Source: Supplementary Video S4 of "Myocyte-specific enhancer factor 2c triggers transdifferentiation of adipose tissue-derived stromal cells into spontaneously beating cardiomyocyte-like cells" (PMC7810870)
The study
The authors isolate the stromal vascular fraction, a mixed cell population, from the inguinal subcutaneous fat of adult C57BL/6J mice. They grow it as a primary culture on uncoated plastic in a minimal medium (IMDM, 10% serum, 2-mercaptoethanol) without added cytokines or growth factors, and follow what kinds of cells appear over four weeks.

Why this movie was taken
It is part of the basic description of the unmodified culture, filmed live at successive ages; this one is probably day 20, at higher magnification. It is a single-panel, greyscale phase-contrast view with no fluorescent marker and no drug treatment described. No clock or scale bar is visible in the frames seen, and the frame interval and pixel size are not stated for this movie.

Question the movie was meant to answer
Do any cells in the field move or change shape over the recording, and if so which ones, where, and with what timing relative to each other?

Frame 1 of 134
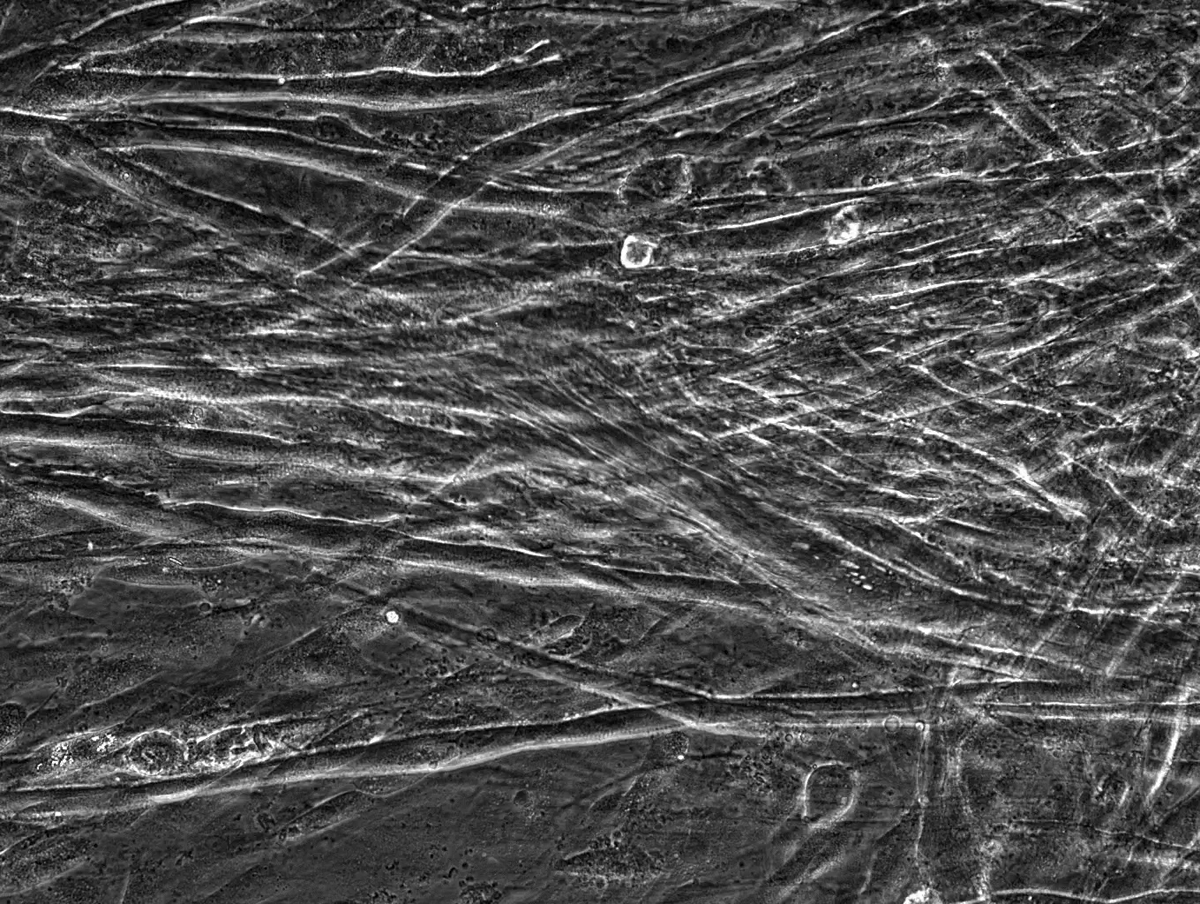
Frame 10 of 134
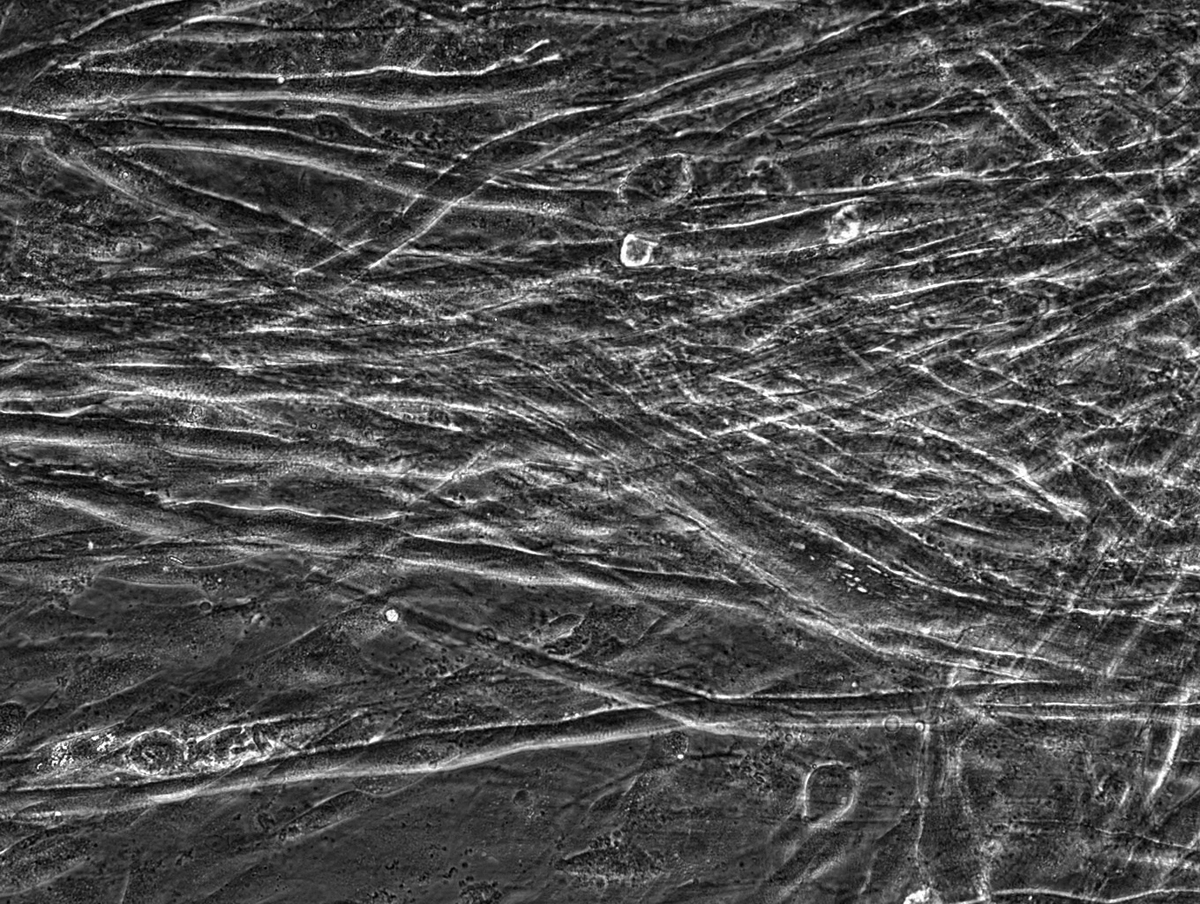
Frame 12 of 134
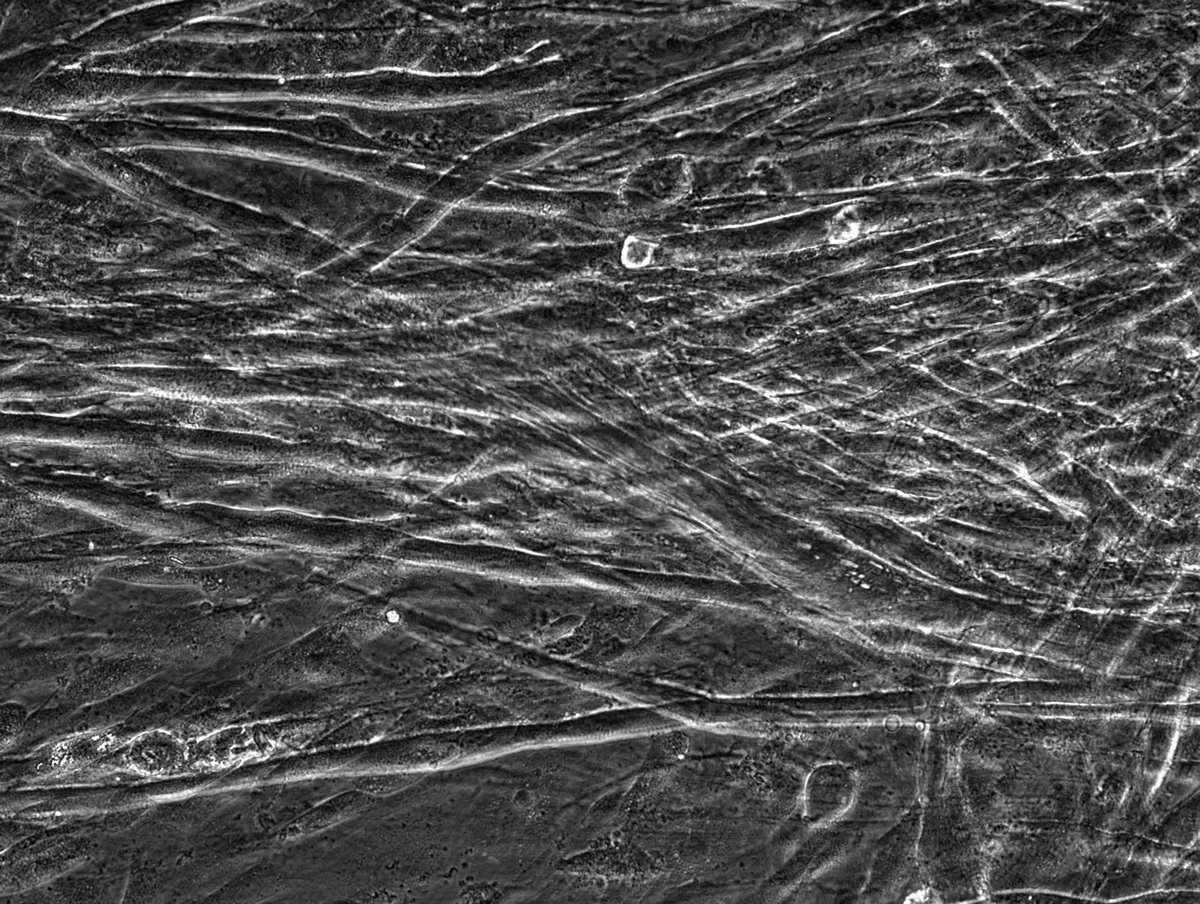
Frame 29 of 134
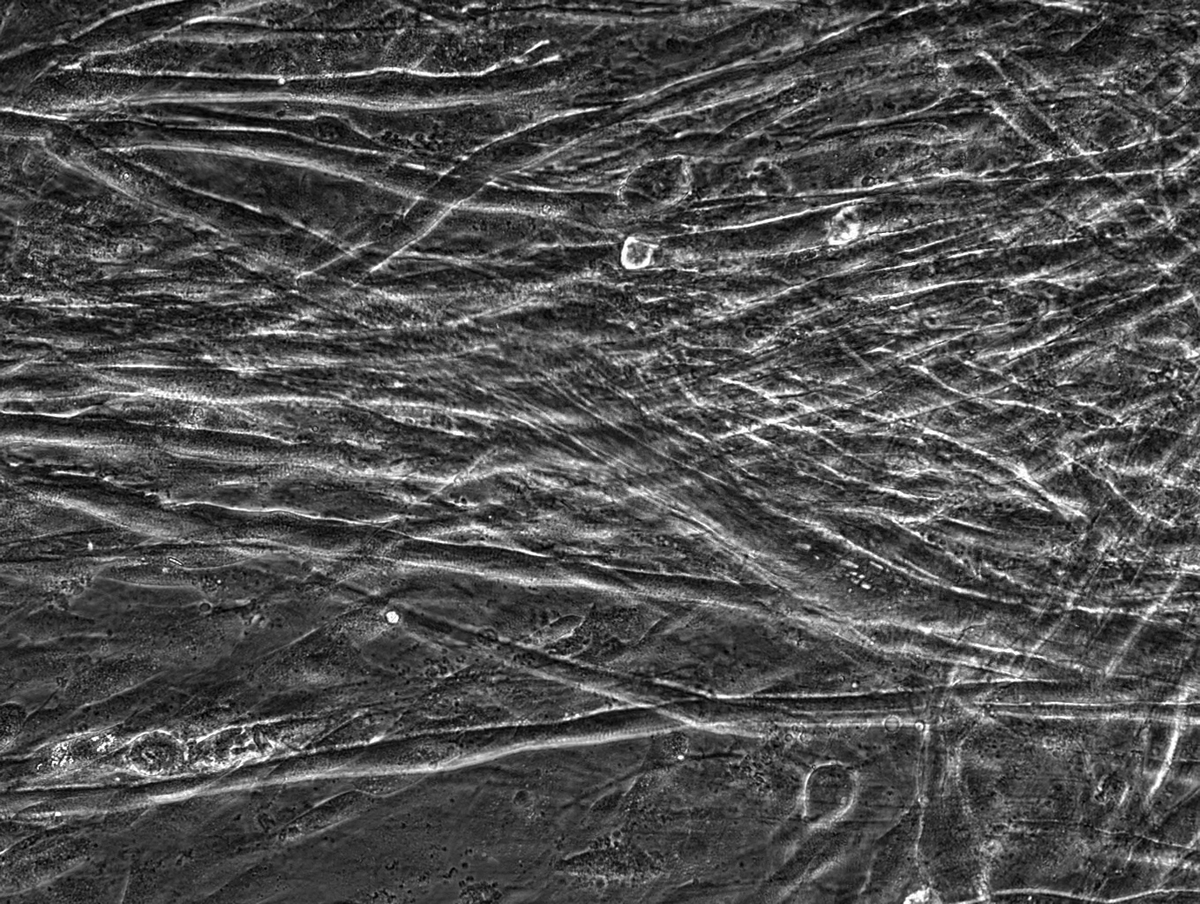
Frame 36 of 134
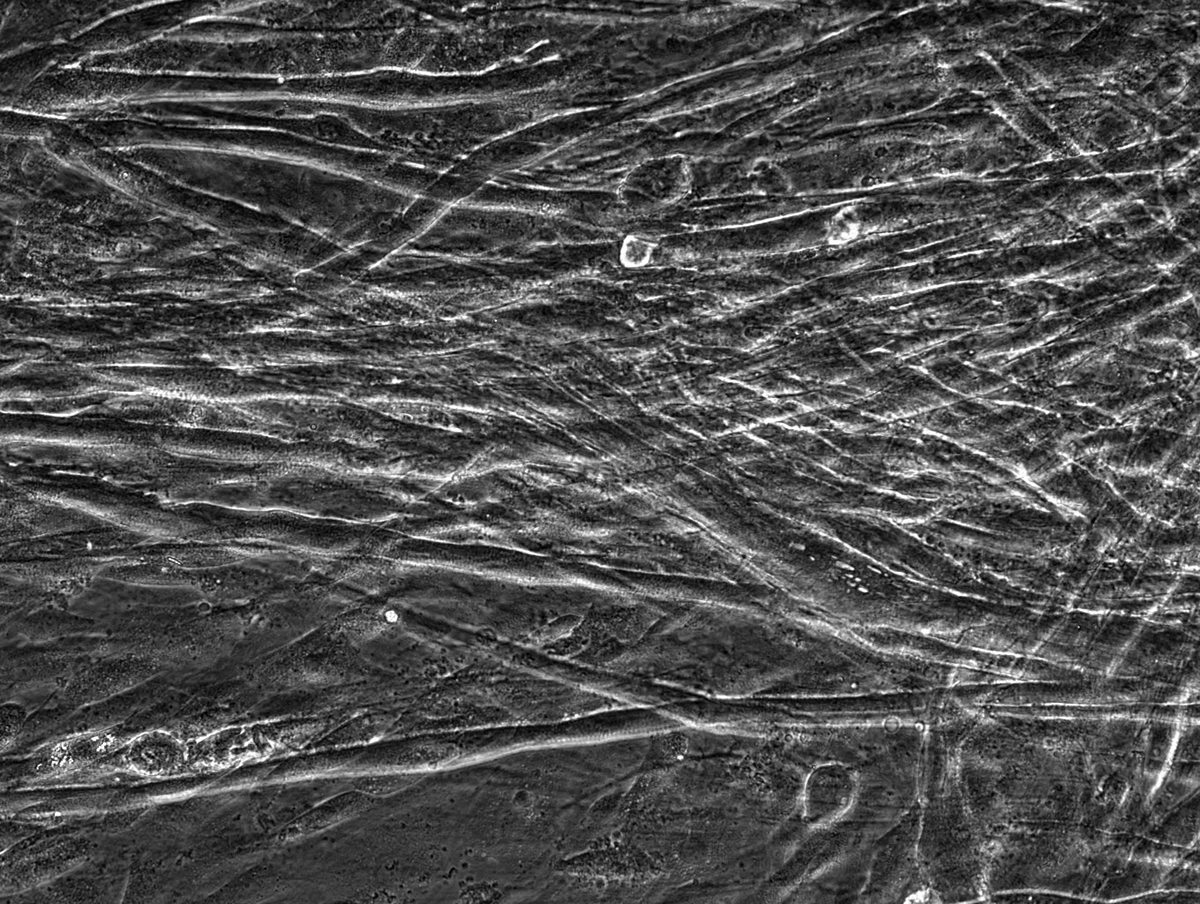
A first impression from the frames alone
The most conspicuously moving tissue may not be the tissue making the force, and the far end lets go last. The core and the inclusions move by similar amounts, in the same frame and the same direction, toward the far end. The inclusions therefore move away from the core rather than being drawn in. The notes find displacements converging below the core and just beyond the inclusions, with stretched tissue behind the core. On relaxation the inclusions trail the core by about a frame in all seven contractions that could be timed. Inference: the shortening cells lie toward the far end, and the blurred core is partly cargo. A late release at one end with no resolvable onset delay suggests either longer calcium or cross-bridge lifetimes there, or softer, more viscous surroundings.

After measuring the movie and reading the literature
One half shortens; parts of it relax late
In one beating band of fat-derived heart-like cells, the right half shortens and the left half is stretched at every beat, and some patches in the shortening half relax about one frame later than the rest, for a reason the movie cannot show.

No force, calcium or cutting test exists for this field, so what follows is motion only, from one band in one movie. The cause is untested.

The movie shows an S-shaped band of fat-derived beating cells; Figure 1c of the paper is the same field, day 20. The first reader proposed that the moving core is partly cargo pulled by cells toward the far end, and that the far end releases last.

I measured motion against a resting reference; template matching agreed in five of five regions. Core and inclusions both go rightwards by similar amounts, but one goes down and the other up. They approach each other in ten of ten peaks. That premise is wrong.

The conclusion survives in altered form. Divergence misleads, because the band straightens and sweeps sideways. Along the fibres, 14 of 15 segments on the left are stretched and 17 of 17 on the right shorten, through the lower core and the inclusions. The strongest shortening is beside the inclusions. Fine maps are patchy. Stretch does not prove passivity.

The lag is real. Inclusions half-relax 0.65-1.29 frames after the core in eight of eight beats, though their upward motion leads in eight of eight. Displacement puts the late tissue chiefly near x 900, but segment strain also finds late release further out on the lower line in seven of seven beats. So 'the far end lets go last' is true in patches.

Near the inclusions, tissue upstream passes its rest length during relaxation. This appears on one of three lines. Granule pairs ending at one granule show it three of three times, but pairs ending on two nearby granules show it zero of six. Cells overlap there, so slip between cells may explain part of it.

The best reading is unequal contractile segments in series that relax at different times (about 0.6). Viscous drag is not excluded (0.3). The paper's day-28 calcium movie shows one cell decaying more slowly after five of five peaks examined, with a second, dim cell in between; but its upstroke is also slightly different, and it is another field. Calcium is a candidate only.

S3 and S5 repeat neighbouring shortened and stretched zones and stable lags, without a noise control for strain; the reversal is absent in both.

The paper reports synchrony and single-point rates, not this. Shortening flanked by stretch is known, as is sarcomere 'give'. What remains new is small: patches late at every timed beat in this culture type.

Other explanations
1. First reader's reading: force only beyond the inclusions, core as cargo. Against: the inclusions approach the core in 10 of 10 peaks, and shortening runs from x 600 through the inclusions. For: strongest shortening is by the inclusions and the core's upper-left is stretched. As worded 0.15; the weaker claim, net pull toward the far end, is supported.

2. Softer or more viscous surroundings hold patches displaced. For: a strip that returns slowly would by itself leave upstream tissue stretched and downstream tissue shortened, so the reversal does not exclude it. Against: inclusion x goes on rising after the core's peak in 7 of 8 beats, and granules about 23 px apart differ. 0.3.

3. Straightening of a curved band. Explains the down and up motion and the transverse strain, not the fibre shortening or the x-only lag. Contributes.

4. Slip between overlapping cells or measurement artefact. Slip is likely real and may account for part of the reversal (0.35 for that part). Whole lag as artefact 0.05: core-inclusion loops within the same frames keep their sense.

5. Cross-bridge kinetics: cannot be separated from calcium here.

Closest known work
Nearest: PMC6895104 (opened): strain maps of spontaneously beating cardiomyocyte tissue show compression at the contraction centre and tension on either side. Same: shortening beside stretch. Left as new: fat-derived cells, and late release in fixed patches of the shortening half (not found in the passages read).

PMC7932984 (opened): fast myofibril relaxation begins with 'give' of a few weak sarcomeres. Same logic, sarcomere scale.
PMC11327019 (opened): sarcomeres move asynchronously with synchronous local calcium; weighs against needing calcium differences.
PMC13574337 (opened): sarcomere tug-of-war with overextension beyond rest at the end of contraction; largely stochastic, whereas here the same patches are late each beat.
PMC5290532 (opened): beating SVF cells; no regional mechanics in the passages read.
PMC10716988 (abstract in search only): early shortening then rebound stretch from electrical delay.

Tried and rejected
Divergence as the measure of shortening: rejected, transverse sweep dominates it. Late release confined to one strip (my first version): rejected, because lower line 980-1120 is also late in 7 of 7 beats. Reversal in S3 and S5: not found. This field inside S3: no match (best 0.14). Second flow mode, small movements between main beats: seen, not pursued. First calcium boxes were poorly placed and redone.

